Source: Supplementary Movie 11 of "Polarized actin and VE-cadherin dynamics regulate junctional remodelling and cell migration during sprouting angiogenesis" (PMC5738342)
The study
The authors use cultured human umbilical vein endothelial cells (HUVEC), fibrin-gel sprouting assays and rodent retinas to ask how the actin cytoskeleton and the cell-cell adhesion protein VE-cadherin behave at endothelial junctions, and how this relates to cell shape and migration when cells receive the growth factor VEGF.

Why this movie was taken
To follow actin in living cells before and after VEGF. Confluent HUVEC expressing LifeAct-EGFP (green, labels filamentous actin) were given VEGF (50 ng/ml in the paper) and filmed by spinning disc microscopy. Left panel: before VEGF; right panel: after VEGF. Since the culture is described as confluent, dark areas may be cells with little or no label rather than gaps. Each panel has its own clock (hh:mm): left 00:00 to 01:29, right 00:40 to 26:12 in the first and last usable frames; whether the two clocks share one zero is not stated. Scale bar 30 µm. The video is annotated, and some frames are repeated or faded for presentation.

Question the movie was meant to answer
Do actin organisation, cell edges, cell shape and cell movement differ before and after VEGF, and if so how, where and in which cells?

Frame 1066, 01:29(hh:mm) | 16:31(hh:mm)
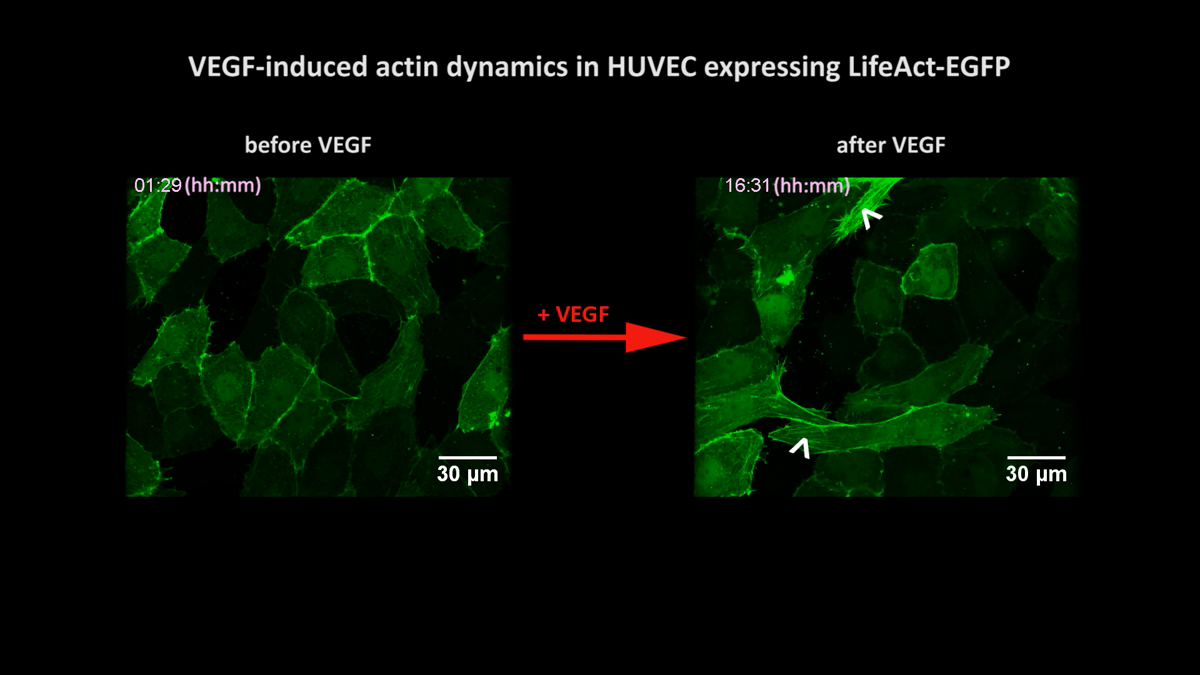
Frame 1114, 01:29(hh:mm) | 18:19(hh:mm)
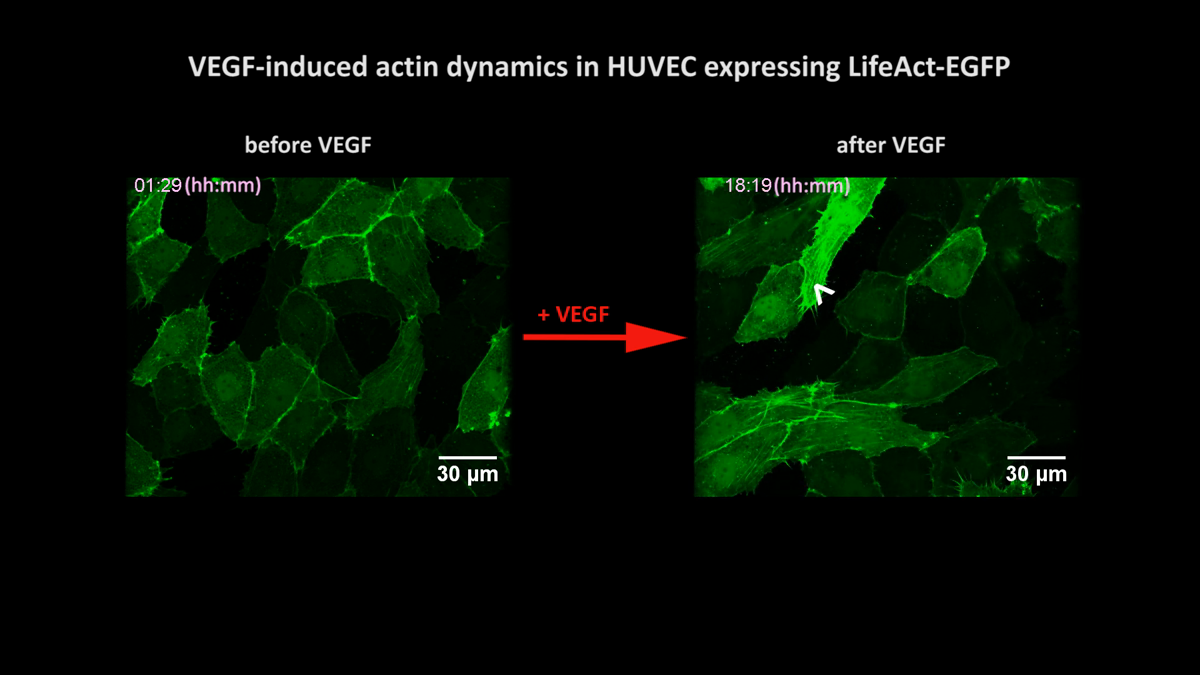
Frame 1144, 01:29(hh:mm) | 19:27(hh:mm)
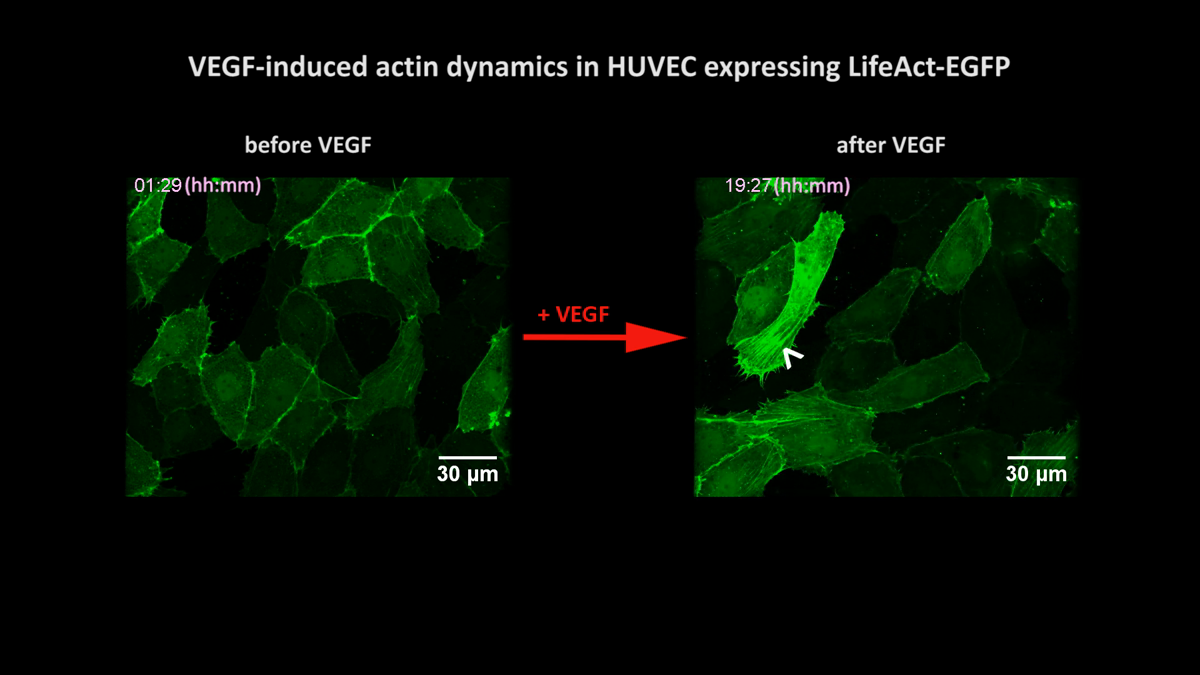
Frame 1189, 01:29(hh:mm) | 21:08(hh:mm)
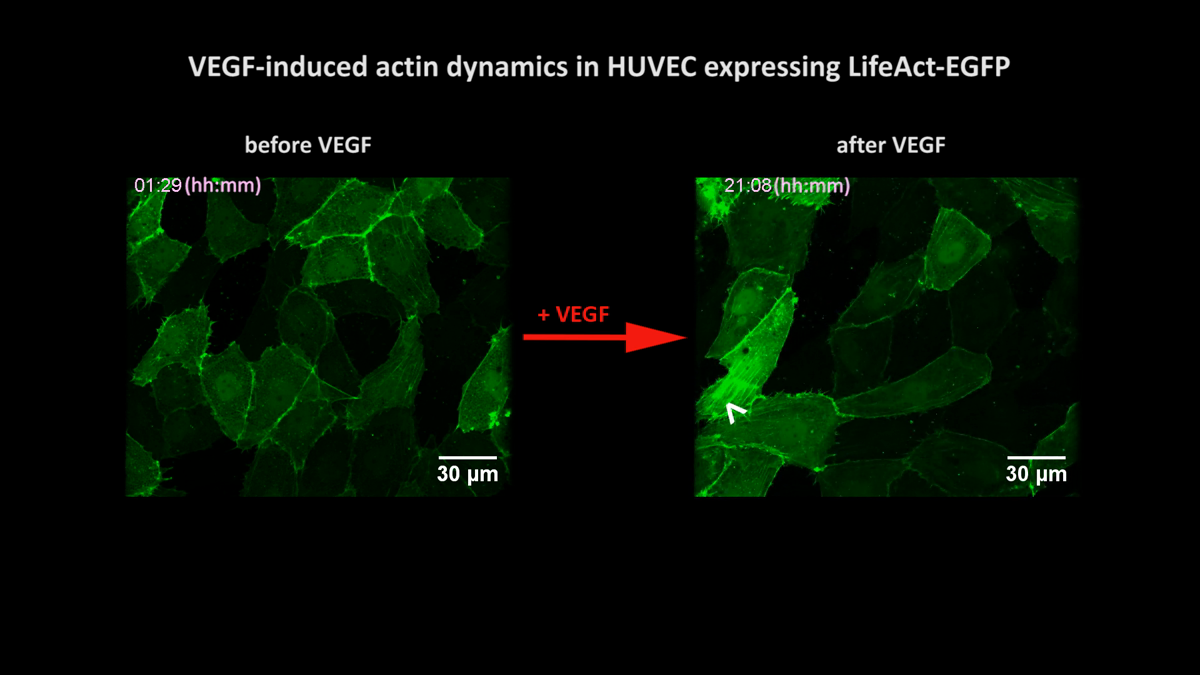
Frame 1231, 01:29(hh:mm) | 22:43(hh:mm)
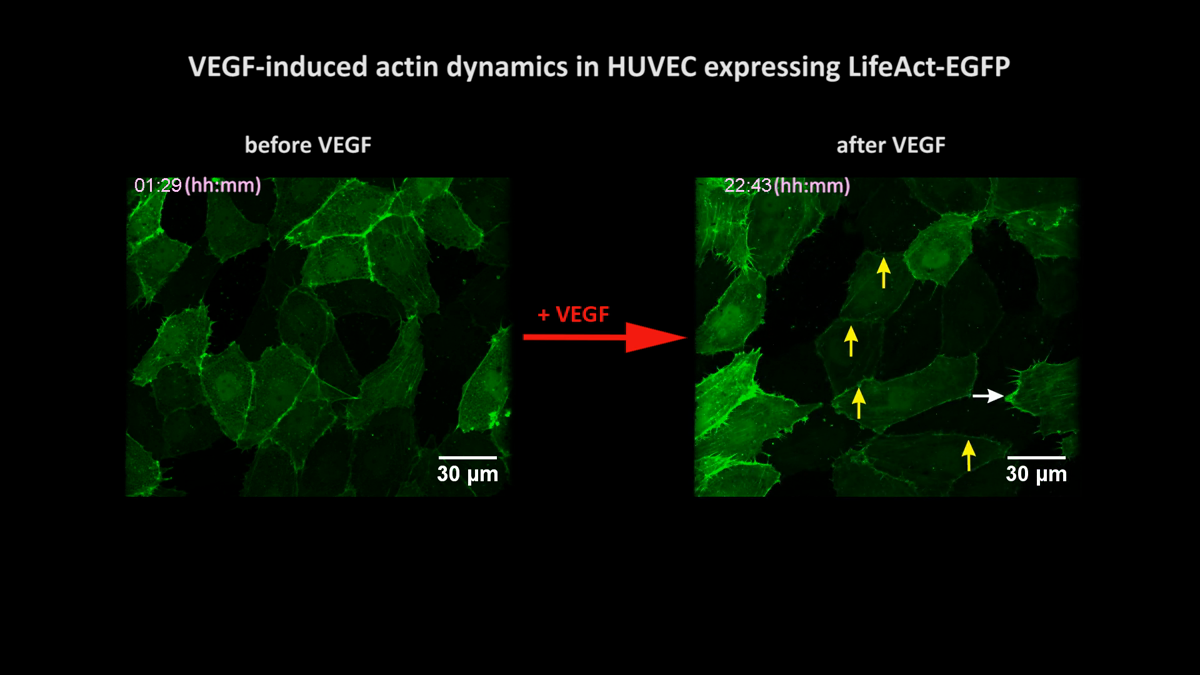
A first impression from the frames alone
A migrating cell slides round a nearly stationary neighbour on a long contact whose actin edge straightens at the rear. Seen: the front reaches the compact cell around 17:05-17:25, slides along it, curves beneath it by 19:27, then reaches the left group by about 20:21-20:34. A straight bright actin line lies along the compact cell at 20:48-21:08 while the cell body keeps moving. Established: endothelial cells can move while keeping junctions. Inference: the contact may work as a sliding track or be continuously rebuilt, with protrusion at the free front and a tensed junction at the side or rear. Contact redirects this cell rather than stopping it.

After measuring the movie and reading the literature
Migrating endothelial cell slides along a slower neighbour
After VEGF, one elongated blood-vessel cell was measured crawling past a slower neighbour while staying pressed against it, and the border between them went from bowed to nearly straight; what holds the two cells together, and whether the border is under tension, was not tested.

What this movie cannot settle comes first: there is no VE-cadherin label, no depth and no laser cut, so adhesion, junction renewal and tension at the border are untested. The measurements come from one cell pair (1 of 1).

Some VEGF-treated endothelial cells become long and travel while neighbours barely move. The finding concerns one very bright cell that enters at the top and passes a compact cell. The description is accurate. The cell touches the compact cell by about 17:32, runs down its side, curves under its lower edge, leaves it and reaches the left group at about 20:20-20:27. Decoded frames are not repeated, and drift is small up to frame 1186.

The cells slip past each other: a vacuole in the migrating cell moves 27 µm along the border in 1.13 h while the neighbour's nucleus moves about 2 µm net. The neighbour is slow rather than still, about 13 µm in four hours. The border also changes shape, though not steadily. It is nearly straight when short and new, bows by 10-12 µm while the front wraps round the neighbour, and flattens to 1-5 µm from frame 1159. It shortens too, but at similar lengths (57 and 60 µm) the bow is 11.9 and then 3.4 µm.

Several results count against a stronger reading. The actin line stands out more late on (1.3-1.4 times the cell body), but because the body dims: its own brightness does not rise, and it is missing from the front half at 1159. The other two migrating cells in this movie also have long actin-lined side borders, yet by eye neither shows a clear bowed-to-straight change.

The safest reading is that a front-driven cell keeps a side contact with its neighbour as it passes. The border flattens as the broad front lobe moves off and the tapering rear is drawn along. Tension is possible. Crawling over or under looks unlikely as the main mode, since the border stays sharp and the neighbour's nucleus uncovered. Whether contact redirects the cell cannot be judged.

The paper already carries the main idea. Its abstract says small lateral protrusions allow relative cell movement, it contrasts elongated migrating with slow polygonal cells using this movie, and Fig. 7b marks what appears to be this cell. Fixed cells in Fig. 6a and Supplementary Fig. 6 show VE-cadherin and actin along such side borders. The nearest other paper shows zebrafish endothelial cells moving along each other by a junctional ratchet. What is left is a shape change in one pair. Real, but ordinary.

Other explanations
1. The straight line is a tensed actin cable. For: smooth, spans from rear tip to a spur at the neighbour's lower corner that stays within about 1 µm from 1177 to 1195; flattening occurs at similar length. Against: shape change alone could do it; peak brightness does not rise; no recoil test; not evident in 2 of 2 other movers. About 25% that tension contributes; compatible with the main account.
2. Crawling partly over or under the neighbour. For: no z; small overlaps are described in this system. Against: border stays sharp and the neighbour's nucleus is not covered. About 10% as the main mode.
3. Bare edges merely abutting. For: junction protein not imaged. Against: no gap seen in the frames viewed from first contact to 1213, at this resolution. About 15%.
4. Contact redirects the cell. The front wraps round and then leaves, but the cell meets the neighbour almost as soon as it enters, so there is no free path to compare. Cannot tell.
5. Drift or repeated frames. Unlikely by checks up to frame 1186; later drift is less well bounded, but the slip is a difference between two cells in the same frames.

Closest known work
PMC5738342 (source, opened): same cells, same idea; lacks slip measurement and border shape over time.
Nearest other paper: PMC6119192 (opened): zebrafish endothelial cells move along and over each other by a junction-based lamellipodia ratchet while keeping the junction, with VE-cadherin and ZO1 imaged; differs in being developing vessels and junction elongation.
PMC7815704 (opened): review stating that lateral JAIL allow relative displacement of adjacent cells.
PMC6594931 (opened): endothelial cells pass one another in sprouts and keep contact; nuclear tracking, no actin.
PMC8110786 (opened): tensile asymmetric junctions between leader rear and follower front, not side passing.
PMC2845098 (search abstract only).
Left as new: only the bowing and flattening of the border in one pair.

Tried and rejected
First contact trace jumped to the neighbour's far edge in 1132, 1141 and 1150; redone with waypoints and jitter. Threshold tracking merged or switched objects in 1108 and 1114 and met the left group after 1168, so those positions were not used. Vacuole tracking before 1171 was unstable and not used. Two of three drift tiles followed cells. Redirection test abandoned: no free approach path. Looking for a repeat of the flattening in the first and third movers gave no clear case.

